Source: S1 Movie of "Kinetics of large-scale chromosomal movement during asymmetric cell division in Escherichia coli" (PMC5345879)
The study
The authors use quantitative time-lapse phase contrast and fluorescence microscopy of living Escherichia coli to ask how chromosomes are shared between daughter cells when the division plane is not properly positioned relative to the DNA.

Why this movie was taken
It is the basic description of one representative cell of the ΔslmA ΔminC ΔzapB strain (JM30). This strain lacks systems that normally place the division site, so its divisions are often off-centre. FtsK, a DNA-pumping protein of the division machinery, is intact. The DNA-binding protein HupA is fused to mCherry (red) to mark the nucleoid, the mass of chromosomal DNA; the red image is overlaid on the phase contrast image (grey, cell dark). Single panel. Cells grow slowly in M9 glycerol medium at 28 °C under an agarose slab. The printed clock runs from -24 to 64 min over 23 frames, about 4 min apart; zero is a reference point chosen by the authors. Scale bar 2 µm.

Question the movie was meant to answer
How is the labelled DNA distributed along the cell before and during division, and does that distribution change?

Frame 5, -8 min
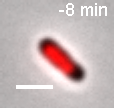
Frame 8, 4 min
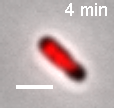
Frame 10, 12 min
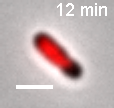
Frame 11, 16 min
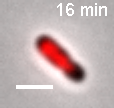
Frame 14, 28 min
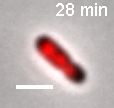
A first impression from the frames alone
Import starts late and rather abruptly, although DNA lies across the septal plane for about half an hour first. Seen: from about -8 to 20 min the nucleoid's end crosses the plane by only about 0.3 µm with no net advance. A lobe then appears at 24-28 min and grows until 44 min, after most visible narrowing. Inference: transfer seems gated, perhaps by septum width, FtsK assembly, or completion of replication or unlinking. The lag also argues against ordinary spreading, for which the wide early opening should be most favourable.

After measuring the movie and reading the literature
DNA transfer waits until the septum narrows
In this one off-centre division the tip of the chromosome sits across the closing wall for at least 16 minutes before DNA moves steadily into the small daughter, a delay the source paper already plots for this same cell and explains by the DNA pump FtsK working well only when the opening is narrow.

The cause of the delay cannot be tested in this movie: neither FtsK, the true pore, nor replication is marked. What can be tested is whether the delay exists, and it does, in this one cell.

When a bacterium divides off-centre, the new wall can close on an unsegregated chromosome. I straightened the cell and measured the share of HupA signal on the small side. It drifts down to about 0.15 at 12-16 min, then climbs to about 0.31 by 44 min and levels off. A three-segment fit starts the rise at 16 min and ends it at 48 min. The nucleoid's tip sits about 0.26 µm past the septum from -8 to 20 min without net advance, then reaches about 0.8 µm; blur is of similar size to that early overhang. The first reader's wording needs trimming. The wait is 16 min from visible constriction, and 24 min only if an extrapolated septum is trusted. The rise is a steady ramp, beginning before the lobe is obvious. Between about 60 and 75% of the visible narrowing precedes it, depending on the starting frame.

The other movies agree where testable. In S3 (one cell) the DAPI share stays level until about 44 min and then reaches about 0.5, while HupA stays flat, so HupA can miss transfer. In S5 (one pump-dead cell) there is no comparable import, only a small late creep while the cell bends. The authors report no large-scale transfer in 13 such cells. By eye, about 12 of 18 of their HupA traces show a wait before a change, two of them outward, and about 6 do not.

The best explanation, inferred for this cell, is that FtsK reaches and holds DNA well only in a narrow opening. In 24 of the authors' cells, start widths average half the original but vary widely (50±26%). Narrowing therefore raises the chance of starting; it is not a strict gate. That same breadth is the authors' argument against a biochemical trigger. Replication or unlinking as the trigger remains untested.

None of this is new. Fig 1C and trace Pos17B1 in S1 Dataset plot this cell's lag and rise; Figs 6-8 time the onset; the Discussion and Fig 9 give the explanation. Nearest other papers place terminus separation or pump assembly around constriction. A sound observation, already published, so of low interest as a lead.

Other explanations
1. Wait for replication to end or sisters to unlink, about 12%. For: could delay any one cell; no marker excludes it. Against: replication is expected to be complete in this medium (an expectation, which the authors themselves relax in one analysis).
2. Late FtsK arrival or a biochemical trigger, about 8%. For: would give a defined onset; FtsK was not imaged. Against: the paper cites FtsK at the ring before constriction, and start times are broad.
3. Passive spreading or nucleoid growth, about 3%. For: the cell lengthens throughout. Against: no comparable gain in 13 pump-dead cells or in S5, and no gain in this cell while the opening is wide.
4. Display or tracking artefact, about 2%. For: overlay, mild saturation, extrapolated early septum. Against: the authors' own trace of this cell has the same shape.

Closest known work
PMC5345879 (source, opened): same cell, same lag, same septum-width explanation, timed against ZipA-GFP. Nothing in the observation is left as new; only a replisome marker and FtsK imaged together with HupA are missing there. PMC5391129 (opened, passages): E. coli dif copies separate after the onset of constriction in slow growth; terminus only, not bulk transfer. PMC3646729 (opened, passages): B. subtilis SpoIIIE arrives before constriction and follows the closing septum; different organism and programme. PMC3140498 (abstract only): FtsK activity limited to about 400 kb around dif.

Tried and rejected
Four septum definitions: onset stays at 15-17 min. Single ramp from the start: fits far worse with the septum tracked (residual sum of squares 0.041-0.044 against about 0.002). Early fall in share (0.23 to 0.145, -24 to 12 min) as outward pumping: rejected, because the septum is extrapolated there and the pump-dead cell falls similarly. S5 own-septum values before 0 min and after about 28 min: not used, the tracker jumps. S5 DAPI overlay: noisy and contrast-scaled, so I relied on HupA and Fig 4. S5 HupA share did creep from 0.12 to about 0.15 late with a fixed septum; the cell bends then, so I do not read it as import, but it goes against a perfectly flat control.

